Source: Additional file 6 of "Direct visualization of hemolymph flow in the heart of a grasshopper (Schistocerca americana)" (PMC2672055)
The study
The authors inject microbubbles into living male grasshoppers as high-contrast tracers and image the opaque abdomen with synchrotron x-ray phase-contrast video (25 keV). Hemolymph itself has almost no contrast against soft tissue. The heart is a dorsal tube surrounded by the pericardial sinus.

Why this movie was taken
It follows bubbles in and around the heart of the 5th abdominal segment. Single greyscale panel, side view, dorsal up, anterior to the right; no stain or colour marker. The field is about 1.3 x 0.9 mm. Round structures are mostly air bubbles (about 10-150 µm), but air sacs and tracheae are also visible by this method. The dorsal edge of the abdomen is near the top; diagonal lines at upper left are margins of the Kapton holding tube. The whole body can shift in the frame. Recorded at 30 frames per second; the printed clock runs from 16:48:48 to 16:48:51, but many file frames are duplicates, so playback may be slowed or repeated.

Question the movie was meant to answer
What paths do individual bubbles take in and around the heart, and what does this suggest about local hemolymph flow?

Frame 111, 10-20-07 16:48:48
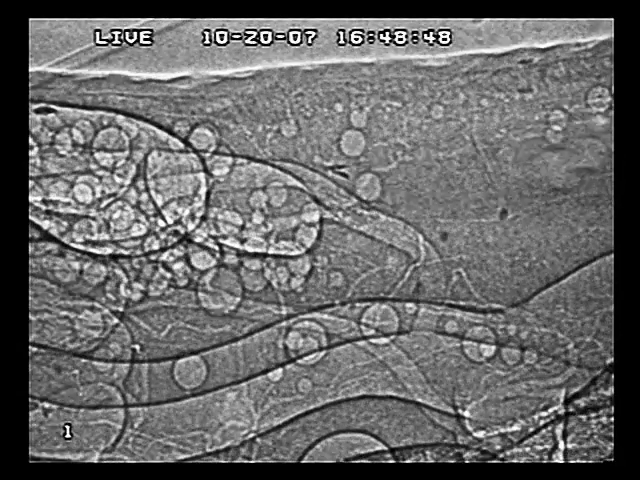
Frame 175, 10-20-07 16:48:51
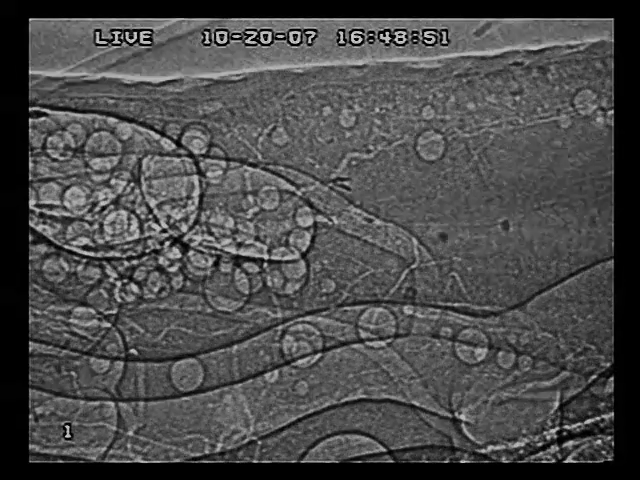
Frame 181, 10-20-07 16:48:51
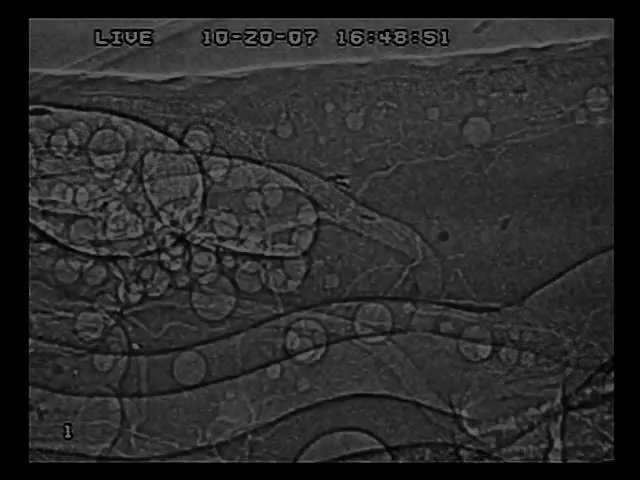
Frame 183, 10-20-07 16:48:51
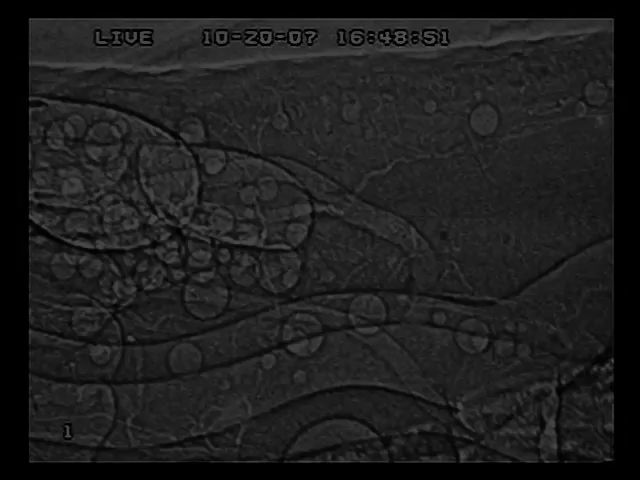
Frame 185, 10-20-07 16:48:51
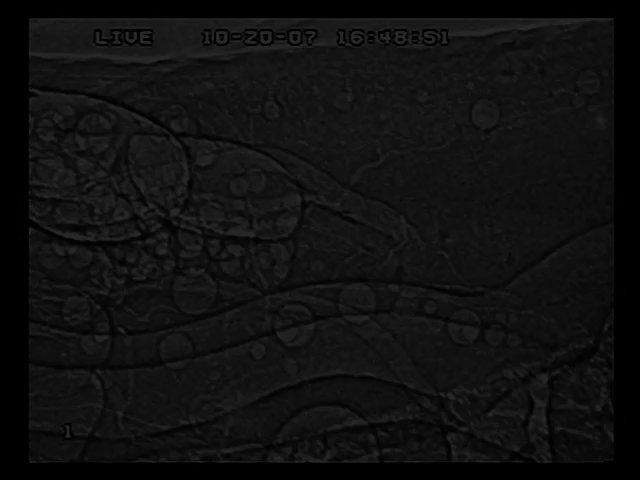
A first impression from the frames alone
The climbing bubble rises before the strand bows, so heart widening may not drive the climb; buoyant release is a serious alternative. Seen, per the tracked path: the bubble lingers about 0.4 s at the trachea, climbs about 0.4 mm in 0.4 s, and turns headward just as the second bowing begins. Most of the climb thus precedes the apparent widening that should suck it in. Established physics: a rigid-surfaced air sphere in water-like fluid rises at about 1 mm/s when it is a little over 40 µm across, which is the observed pace, provided image dorsal is also up against gravity. Inference: the bubble may have come loose from beneath the trachea, floated up, and only then been caught by headward dorsal flow. Only the sharp turn would then report circulation. Returning abdominal movement could also have pushed it.

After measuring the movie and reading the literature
A bubble floats up between grasshopper heartbeats
In one living grasshopper, one air bubble about 60 micrometres wide rose about 0.4 mm in half a second between two headward blood pulses and was swept headward when the next pulse came; floating alone could give that pace, so this climb by itself does not show that blood was drawn into the heart, though it does not rule it out.

This film is offered as a possible entry of a bubble through a valve-like opening, an ostium, in the grasshopper heart. Does its upward leg report blood flow, or a bubble floating up? The decisive tests, an inverted animal or a neutral tracer beside the bubble, cannot be run on these files, so the cause stays untested. Everything below rests on one climb by one bubble.

The observation holds. With body movement removed, the bubble lingers about 0.4 s near the trachea, climbs 0.39-0.43 mm in 0.47 s and bends headward. It is hard to see behind the sacs, but a search in unmarked frames found it near the authors' marker at 12 of 12 times, 9 of them independent of the template. The dorsal strand begins its second bow as the steep climb ends.

Buoyancy is a serious alternative. The bubble is about 60 um wide, not 40, and would rise at about 2 mm/s in water or 1 mm/s in fluid twice as viscous. It averaged 0.8-0.9 mm/s. The authors state that bubbles were buoyant and dorsal was up.

Several measurements go against floating alone. The bubble first dipped ventrally while the tracheal edge did too. Its speed was uneven, and its fastest steps exceed free rise in the more viscous case. The one other free bubble followed, 53 um wide, rose at a fifth of its computed speed and then stopped.

The first reader's timing argument assumes that bowing means heart widening. That is unresolved. Bowing coincides with fast headward bubble movement in 3 of 3 bows, the last incomplete, and in the source forward flow accompanies compression. Yet the tracheal edge, my stand-in for sinus depth, moved strongly in only the second beat and was already returning during the climb, and the bubble passed dorsal to the bowed strand. The heart wall is not seen. Timing thus neither supports nor excludes inflow.

Abdominal return begins after most of the climb. S7, the other candidate entry, decides nothing: its jump is unresolved and its phase unmeasured. S3 has no such event.

The source plots this track (Fig. 4A) and warns of buoyancy in general, without applying the warning here. What remains new is the size, speed and timing for this bubble: a specific instance of a published caveat. Neutral tracers have since been used in this species' wings and body.

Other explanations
1. Hemolymph drawn dorsally, through an ostium, before the pulse (authors' reading). For: slow step at j41-43 close to the ostium arrow of Fig. 4A; sideways acceleration afterwards; the 53 um neighbour did not rise as fast, so size alone does not set speed. Against: the pace needs no flow; no ostium is visible; one event. About 30% as main driver, and a likely partial contributor to the mixture.

2. Push by abdominal movement. For: the body moves strongly throughout. Against: the headward return begins only about j46, after nearly all the climb; the climb remains after body correction. About 7%.

3. Suction begun by strand bowing. Against: bow 2 starts at about j48, when the steep climb is over. About 4%.

4. Marker or identity error behind the sacs. Against: 9 of 9 independent unmarked-frame matches. The j47 match is weak. About 4%.

5. Repeated-frame timing artefact: excluded by the one-to-one match.

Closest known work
PMC2672055 (opened, nearest): same bubble, same general buoyancy caveat and remedy. Left as new: this bubble's size, rise speed, comparison with free rise, and timing against strand and pulse.

PMC4351547 (opened, matching passages): x-ray flow imaging with about 13 um CO2 bubbles, computing and subtracting a Stokes rise speed (0.043 mm/s). Same correction; there it is negligible, here comparable to the movement.

PMC10036482 (opened, matching passages): same species, neutrally buoyant 3 and 6 um particles, viscosity 0.00105 Pa s used in calculations; wings and body, not this heart entry.

PMC4518216 (opened, searched for buoyancy terms): no match. PMC6121077 (search abstract only): ostial entry in mosquitoes.

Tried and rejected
- Fixed-template registration lost lock; updating templates replaced it, except the cuticle patch, which failed after j26 and was not used.
- Strand ridge tracking failed in a check and at other columns; x=400 only.
- Bubble swap behind the sacs: not supported.
- S7 as proof of flow faster than floating: withdrawn. The marker jumps 97 px vertically in one tape frame (about 6 mm/s), but unmarked frame 183 has no good fit there (contrast 19). Between fitted frames 181 and 185 the mean is about 2.5-2.8 mm/s, below about 3.5-3.9 mm/s computed for that 80-85 um bubble; identity across the gap is unproved. S7 therefore decides nothing.
- S7 registration was poor outside a short window and gave no phase.
- My firm statement that bowing is compression and the climb lies wholly in dilation: narrowed, because the tracheal edge was already returning during the climb and moved little in the other two beats.
- Viscosity searches found no grasshopper measurement; 1-2 mPa s assumed.

